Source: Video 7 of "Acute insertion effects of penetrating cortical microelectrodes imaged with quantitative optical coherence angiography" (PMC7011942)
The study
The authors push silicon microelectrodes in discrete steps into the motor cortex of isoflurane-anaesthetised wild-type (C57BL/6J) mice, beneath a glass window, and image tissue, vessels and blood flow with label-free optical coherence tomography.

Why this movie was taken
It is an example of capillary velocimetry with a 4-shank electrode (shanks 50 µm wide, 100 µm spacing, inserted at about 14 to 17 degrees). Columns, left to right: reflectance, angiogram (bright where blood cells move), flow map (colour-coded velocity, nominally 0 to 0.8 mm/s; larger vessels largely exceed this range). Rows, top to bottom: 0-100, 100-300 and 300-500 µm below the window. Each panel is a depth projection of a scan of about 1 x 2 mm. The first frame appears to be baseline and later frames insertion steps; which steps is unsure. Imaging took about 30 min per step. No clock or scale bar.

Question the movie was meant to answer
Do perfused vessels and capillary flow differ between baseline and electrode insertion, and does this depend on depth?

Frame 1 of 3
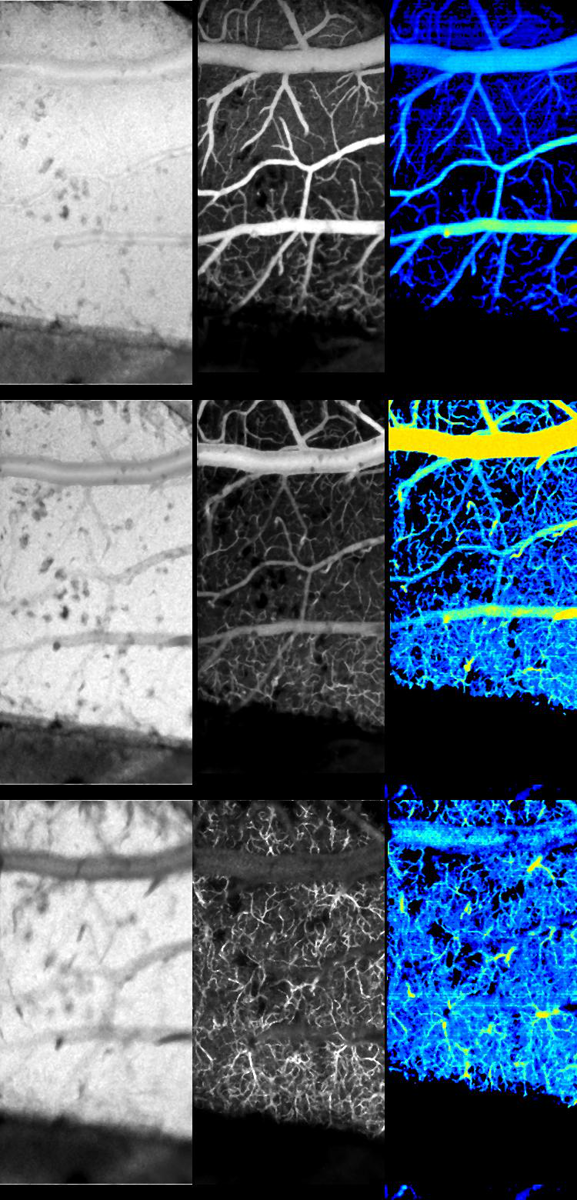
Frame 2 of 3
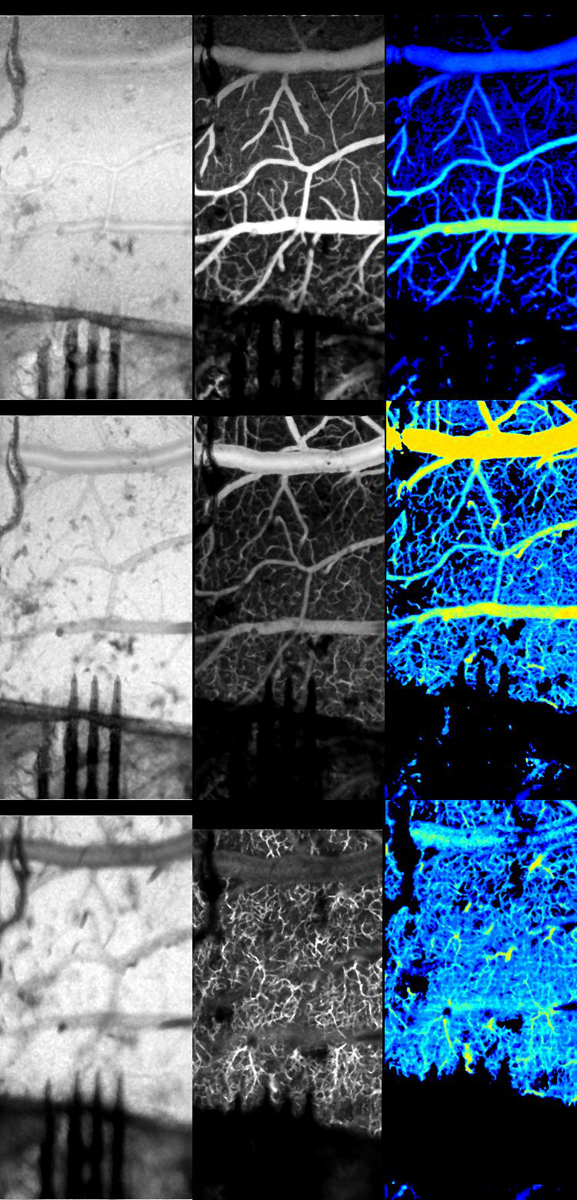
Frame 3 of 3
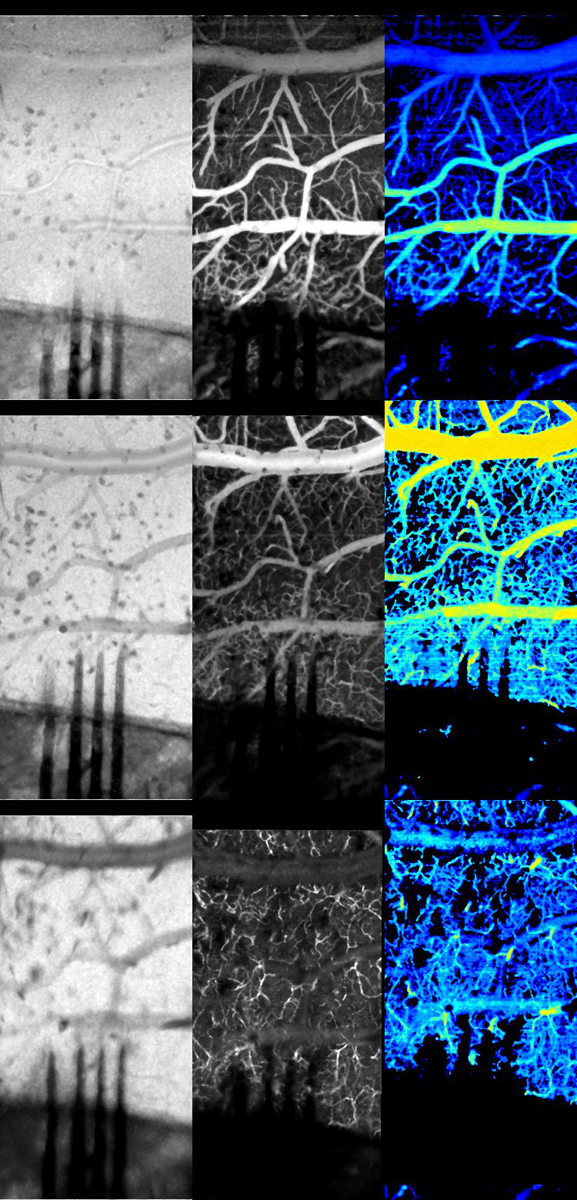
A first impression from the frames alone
Fine deep branches lose detectable flow while fast trunks in the same tissue persist. Seen: gaps open in the deep capillary mesh in frame 3, including far from the shanks where reflectance looks unchanged, yet several fast trunks keep their position. Inference: capillaries, being narrow, could stall or receive fewer red cells when tissue pressure rises or upstream vessels constrict, while arterioles and venules keep flowing. The alternative is a lower signal-to-noise ratio at depth, which would also remove the weakest vessels first.

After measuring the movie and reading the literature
Deep capillary gaps: optical fading or lost flow?
In one mouse with a four-pronged electrode, gaps open in the deep capillary flow map at the last step, but the whole deep layer dims by about 30% and even fast vessels read slower, so fading signal and truly weaker flow cannot be told apart, and the paper already shows this animal's deep decrease.

What cannot be decided comes first: separating lost signal from lost flow needs raw volumes or red-cell imaging, and neither is available. All counts come from one animal and one transition.

Pushing a shank array into cortex could squeeze capillaries while larger vessels stay open. The first reader saw this in the deep slice. The gaps are there. Far from the shanks, deep flow coverage is 0.88, 0.94 and 0.79 in frames 1 to 3; 17% of frame 2's flowing pixels vanish, mostly the slowest. A separate angiogram scan loses the same places. But frame 2 is a high point and baseline has gaps.

Two parts of the description fail. Trunks persist in position, yet 6 of 6 speed bins fall on an uncalibrated colour index. And 8 of 8 largest gaps darken in reflectance.

For fading signal: selective stalling should spare the dim background, as simulated dropout did (0.93), but it fell to 0.74, about as much as bright vessels. With one gain correction, frame 3 matches frame 2 as well as baseline does.

Against it: about 45 of 47 reflectance-stable blocks dim anyway. The slice 2 angiogram rises over 6 of 8 gaps, which surface residue should have dimmed, and change in upper-slice reflectance hardly predicts loss. Simulated defocus lowers contrast variation, which did not change. Gain alone predicts fewer losses than observed. So no single optical cause fits.

For selective stalling: narrow vessels keep 0.57 of their contrast and wide ones 0.68, like simulated dropout. Against: the same difference appears between frames 1 and 2, when flow rose.

I infer fading deep signal with a fixed threshold at about 0.5, a general deep perfusion fall at 0.3, selective stall at 0.12, depth shift at 0.08. These can coexist. A simple swap of vessels between slices is not seen.

None of four other movies repeats a late deep loss with a slice 2 gain; the movie without shanks stays full, and two show drops at other times.

The paper prints this animal as Fig. 11(f), gaps visible, and says flow appeared to rise in slice 2 and fall in slice 3. It warns of focus shifts, residue shadows and intensity-dependent velocimetry. Retinal work shows fixed thresholds lowering apparent vessel density in weak reflectance. Only narrow-vessel selectivity would be new, and the data do not support it over its control comparison.

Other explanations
1. Real general fall in deep perfusion, trunks included, about 0.3. For: both scans dim, reflectance-stable blocks dim, all speed bins fall, slice 2 is not shadowed over most gaps. Against: the dim background falls in proportion, gaps sit in darker tissue, slice 2 apparent flow rises at the same time, and no vessel is tied to a supply change.

2. Selective capillary stall with trunks spared (first reader), about 0.12. For: narrow ridges keep 0.57, wide 0.68 (difference -0.11, CI -0.21 to -0.04), close to simulated dropout (-0.13) and beyond simulated blur (-0.04 to -0.08). Against: the same test from frame 1 to 2, when flow rose, gives -0.17 (selection on frame 1 favours this), the background falls too, and trunks slow. Gain loss plus some stalls is not excluded.

3. Depth shift, about 0.08. Against: frames 2 and 3 slice 3 correlate at 0.70, while far-field cross-slice correlations are below 0.05. A smaller shift within the 200 µm projection is untested.

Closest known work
PMC7011942 (source, opened): nearest; same animal, same deep decrease and slice 2 increase; does not separate narrow from wide vessels. PMC5015963 (opened, passages): retinal OCT angiography, fixed threshold lowers apparent vessel density where reflectance is weaker, beam coupling falls with defocus, scattering and blocking; same kind of artefact, different organ and algorithm. PMC7152803, PMC5841298, PMC11249390, PMC13689752, PMC6991888: search abstracts only, not opened. Left as new: only a possible narrow-vessel bias, which the frame 1-2 comparison does not support.

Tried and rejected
Cross-slice matching for a depth swap: not seen in the far field. Power spectra as a focus test: inconclusive. CV as a test of dropout: not discriminating. Pure global gain: insufficient. Pure surface residue: insufficient. Pure defocus: contradicted by CV. Narrow-versus-wide fading as proof of stalls: also present from frame 1 to 2. Noise added to raw volumes: not possible here. Near-shank loss as biology: not separable from shank shadow.

